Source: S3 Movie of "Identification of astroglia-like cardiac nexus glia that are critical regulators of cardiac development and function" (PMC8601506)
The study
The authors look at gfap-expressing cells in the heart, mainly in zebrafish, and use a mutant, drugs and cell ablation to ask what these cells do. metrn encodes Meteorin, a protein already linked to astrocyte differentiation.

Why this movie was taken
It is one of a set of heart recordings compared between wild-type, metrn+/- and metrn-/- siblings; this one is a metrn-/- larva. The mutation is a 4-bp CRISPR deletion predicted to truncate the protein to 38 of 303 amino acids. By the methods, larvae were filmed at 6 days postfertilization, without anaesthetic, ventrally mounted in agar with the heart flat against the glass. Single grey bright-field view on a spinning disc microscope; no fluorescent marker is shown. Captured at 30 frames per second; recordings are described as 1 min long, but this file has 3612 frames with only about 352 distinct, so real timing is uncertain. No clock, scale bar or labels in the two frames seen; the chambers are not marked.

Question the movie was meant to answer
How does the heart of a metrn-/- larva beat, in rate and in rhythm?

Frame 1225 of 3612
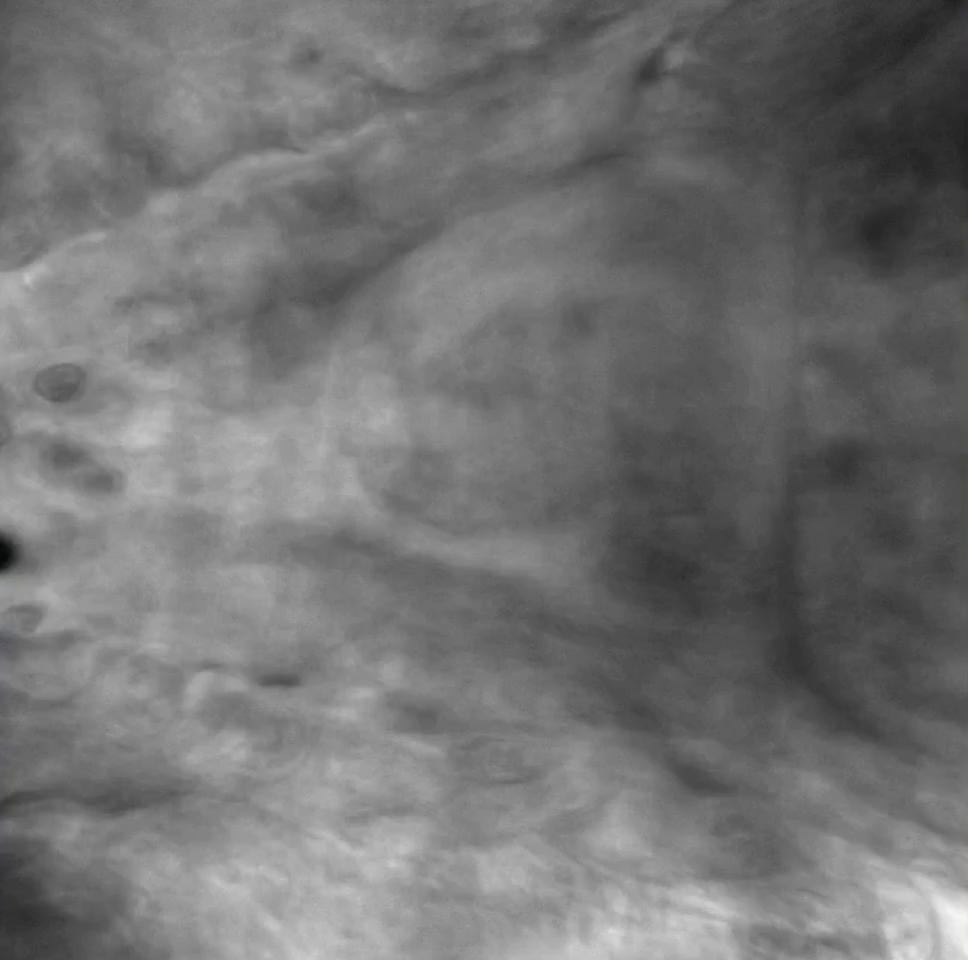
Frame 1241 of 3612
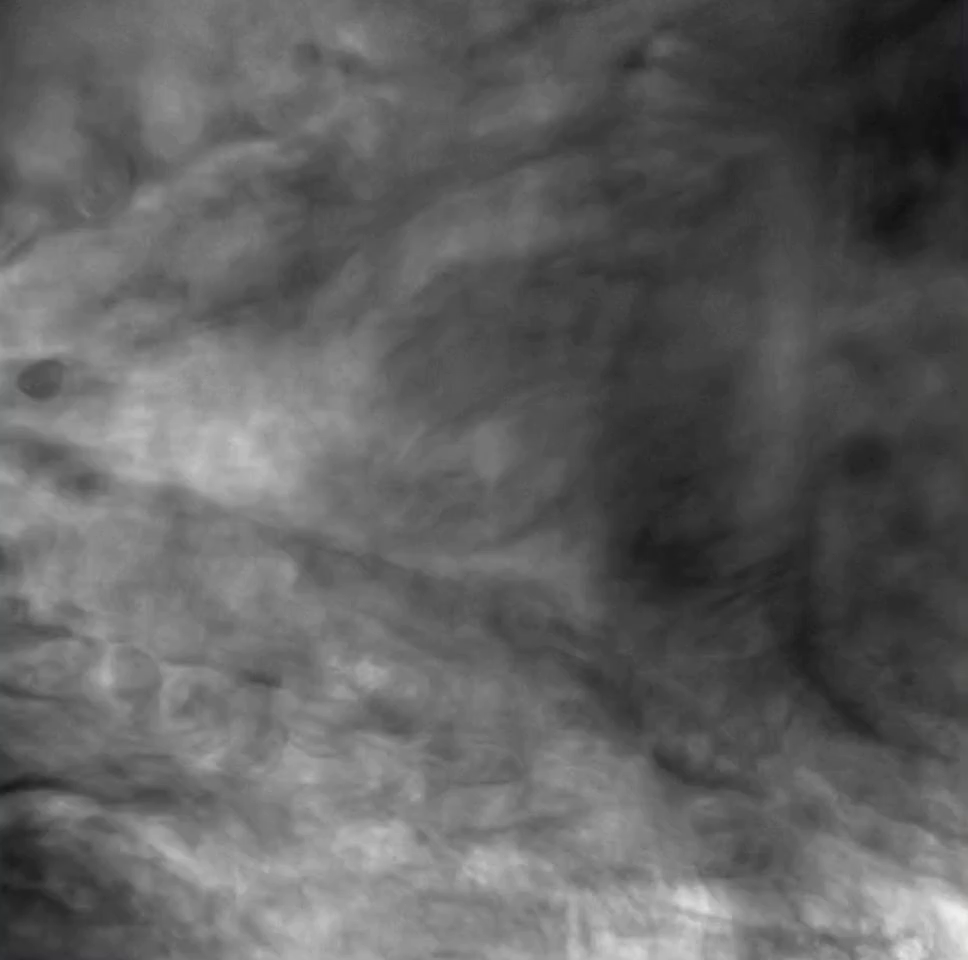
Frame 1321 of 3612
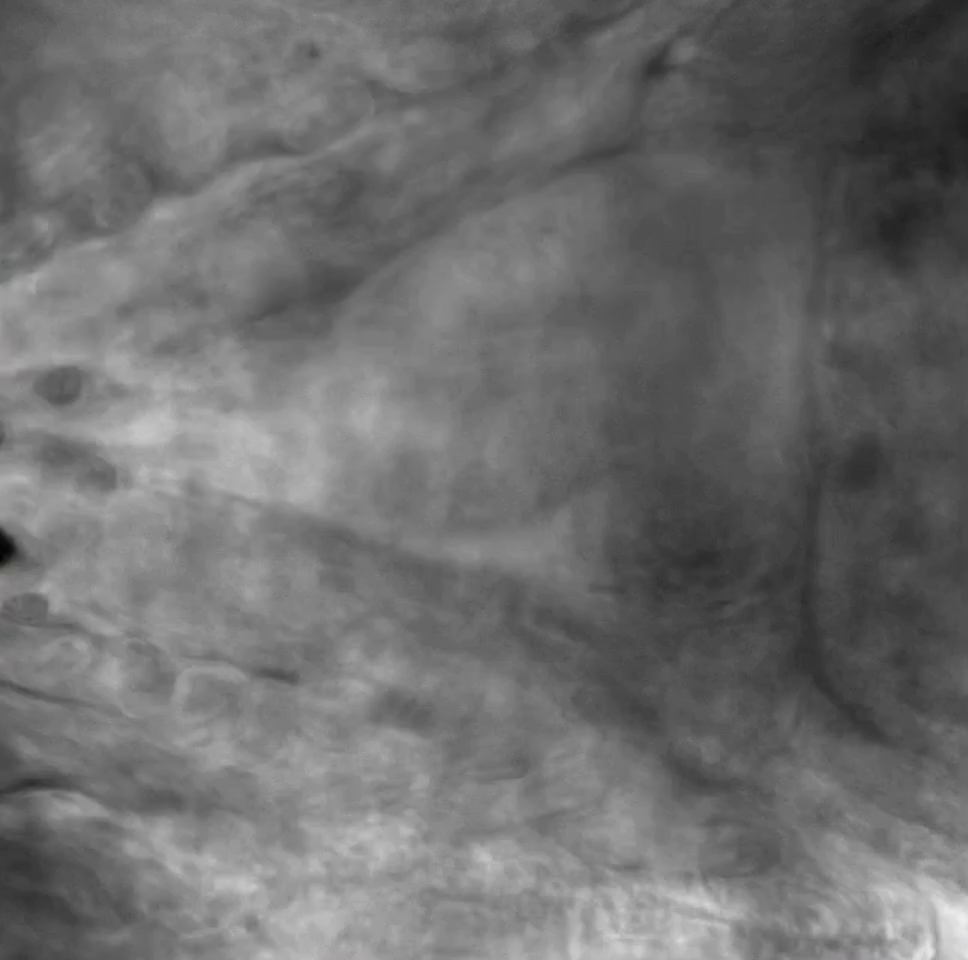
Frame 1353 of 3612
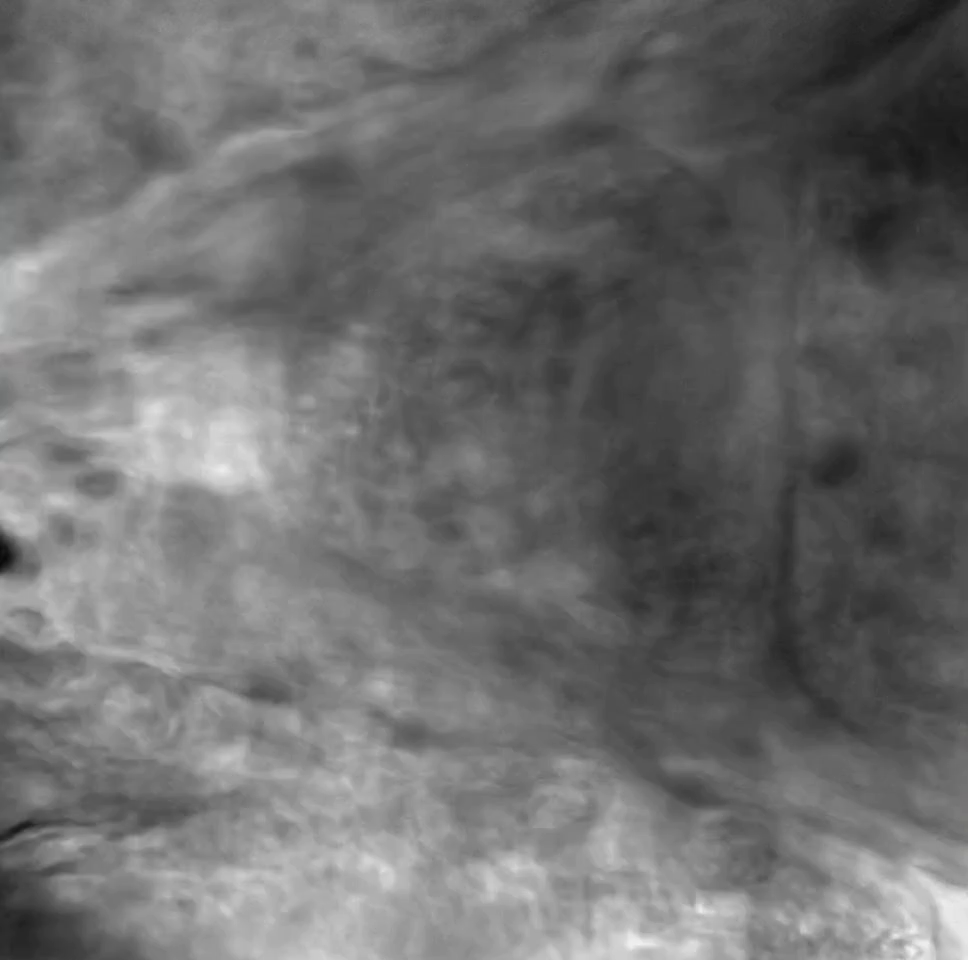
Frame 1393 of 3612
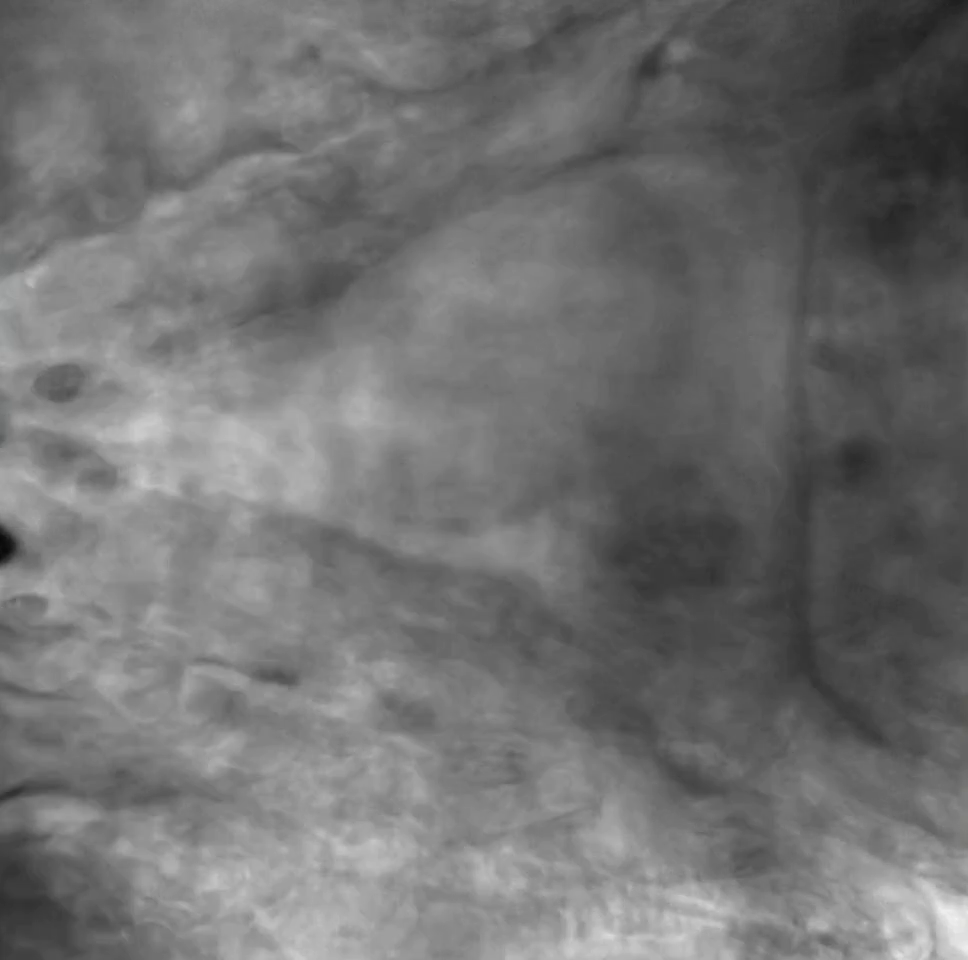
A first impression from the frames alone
Two episodes of slow beating with stretched diastole and intact atrium-to-ventricle order in a metrn-/- larva. Seen: ejections fall about 2.2 distinct images apart in the fast rhythm, but 3-7 apart around 1150-1457 and 8-11 apart from about 3312 to the end. The lower atrium stays dark and full through each pause, then pales, and the ventricle empties about one image later. Known: atrioventricular block would leave the atrium contracting during the pause. Inference: the delay lies in the pacemaker, its exit pathway or its nervous drive. A mean rate over the recording would hide this, because the fast stretches cycle almost as in the wild-type movie described in the notes, where no comparable slowing was found. One larva per genotype cannot tie the slowing to Meteorin.

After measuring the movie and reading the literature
Mutant larva's heart pauses while full, not fibrillating
In one filmed fish larva lacking Meteorin, the heart slowed twice, with rests of up to about 1.9 seconds in which both chambers stayed filled and each restart ran from atrium to ventricle; these rests look like missed pacemaker beats and not the 'ventricular fibrillation' that the paper scored in such mutants.

What cannot be tested comes first: there is no electrical or calcium signal, no full-rate recording and no second metrn-/- movie. So the cause of the slowing, and any link to Meteorin, stay open.

What is seen is clear. A larval heart fills, the atrium squeezes, then the ventricle. For most of the minute this ventricle ejects every 2.2 distinct images, about 160 beats per minute if the file plays in real time. From about frame 1156 to 1471 most gaps lengthen to 3-7 images, then the fast rhythm returns. From frame 3312 to the end there are two complete gaps, of 8 and 11 images, 1.4 and 1.9 s. In the gaps the lower atrium stays dark, the ventricle fills, and blood cells come into sharp view. All 11 ejections in the slow windows follow an atrial emptying by one image; 8 of them end a lengthened gap.

An atrium beating against a blocked ventricle would look different. That is firm for the two longest pauses, where the atrial signal stays flat, and less so for gaps of 3-5 images. Small atrial bumps, one defocused image and late dimming weaken the record but do not reproduce it. Undersampling causes the waxing and waning of the fast stretches, in wild type too, but not long stretches of slow-moving cells. None of five other movies showed comparable loss of atrial motion, by a test that caught only the longest pause here.

The paper cites this movie for arrhythmia, and Fig 8E 'Heart 4' appears, by eye, to be its last 30 s. But it scores low ventricular signal lasting five frames or more as ventricular fibrillation, using a line across the ventricle alone. My version of that rule flagged 17 of 17 runs inside the slow episodes across four variants. It is not specific: it also fired in the S4 ablation movie, which has no such pauses. In this larva the flagged pauses look like rest, not quivering. Only 8-10% of the movie was flagged, against the published 29% group mean, so I do not claim that pauses explain the group result.

Sinoatrial pauses in zebrafish are known: more than three times the median interval, in 2.7% of 5-dpf embryos in one screen (PMC7367351). Two intervals here qualify clearly and one is marginal. So the event is of a known kind; what is new is its identity in this movie. A vagal reflex is a weak lead: one movement preceded episode 1, but 9 of 12 movements were followed by normal intervals.

Fast atrial and ventricular calcium imaging in many siblings, with atropine, and rescoring of the stored recordings for atrial activity would settle it.

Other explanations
1. Ventricular fibrillation, the paper's category. Against: filled, nearly resting chambers, atrium also stopped, organised restarts. Fine quivering faster than 6 images/s cannot be strictly excluded, but the sharp, slowly changing blood cells argue against it. About 5% for these intervals.
2. Atrioventricular block. Against: no clear atrial emptying in the two longest pauses; the shorter gaps (3-5 images) are less secure. About 5%.
3. Frame timing or aliasing. Against: no long holds, low image change, sharp cells. About 3% for the long pauses; but sampling beat does explain the waxing and waning of the fast stretches, also in WT S1, and could contribute to some 3-image intervals.
4. Movement, defocus or dimming mimicking pauses. For: static-tissue correlation falls in both episodes, mean brightness falls late, and frame 3375 is defocused. Against: median-subtracted traces and still frames show the pauses. About 4% as the whole explanation.
5. Vagal reflex slowing after movement (a cause within the best explanation). Of 12 movement events before episode 2, 9 were followed by normal 2-3-image intervals, 1 (frame 1128) came just before episode 1, 1 fell inside it, and 1 (2409) went with a single 5-image interval. S5 has larger jumps without slowing. Suggestive at best, about 30%; not tested.
6. Failing, hypoxic or light-exposed mounted larva. Episode 1 recovered; episode 2 runs to the end. About 20%, not excluded.

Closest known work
Nearest: PMC7367351 (passages opened). Same: transient stops of the atrium in intact zebrafish, defined as sinoatrial pauses; seen in 2.7% of embryos at 5 dpf, hcn4 mutation raising the odds at 2 dpf. Differs: other genes, automated atrial recordings. It shows pauses occur without a metrn mutation.
PMC8601506 (source, opened): same animal; arrhythmia reported and probably plotted, labelled ventricular fibrillation.
PMC12909670 (passages opened): repeats the fibrillation claim without re-examining it in the passages read.
PMC8779270 (passages opened): returned only references.
PMC7785991, PMC9642998, PMC5815850: abstracts only.
Left as new: in this one movie, the long low-signal intervals are whole-heart pauses with preserved order, not fibrillation.

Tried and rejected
Frozen or uneven frames: rejected. Aliasing: rejected for the long pauses, accepted for fast-stretch waxing and waning. Movement as a sufficient trigger: rejected, 9 of 12 events had no effect.
Rule test: my version (at or below mid-range for 0.8 s or more, about 5 distinct images) is not the authors' exact procedure, whose frame unit is unclear. All 17 of 17 flagged runs over four variants in this movie fell in the slow episodes, but raw variants also ran across the organised ejection at frame 3396 because the picture dims. Against a neat reading, the rule also fired without pauses in S4 (raw trace: 2 runs, 3.5%, or 12 runs, 19.9%, depending on threshold) and once in S6 (two variants), so it is unspecific; median-subtracted S4 gave none. S1, S2 and S5 gave none.
Other movies' automatic peak gaps of up to 1.3 s are probably missed peaks; I did not check each by eye. S5's late flat trace is a frozen file. A check printed nothing and was rerun as a check. Correction to my first draft: movements followed by normal intervals are 9 of 12, not 10.

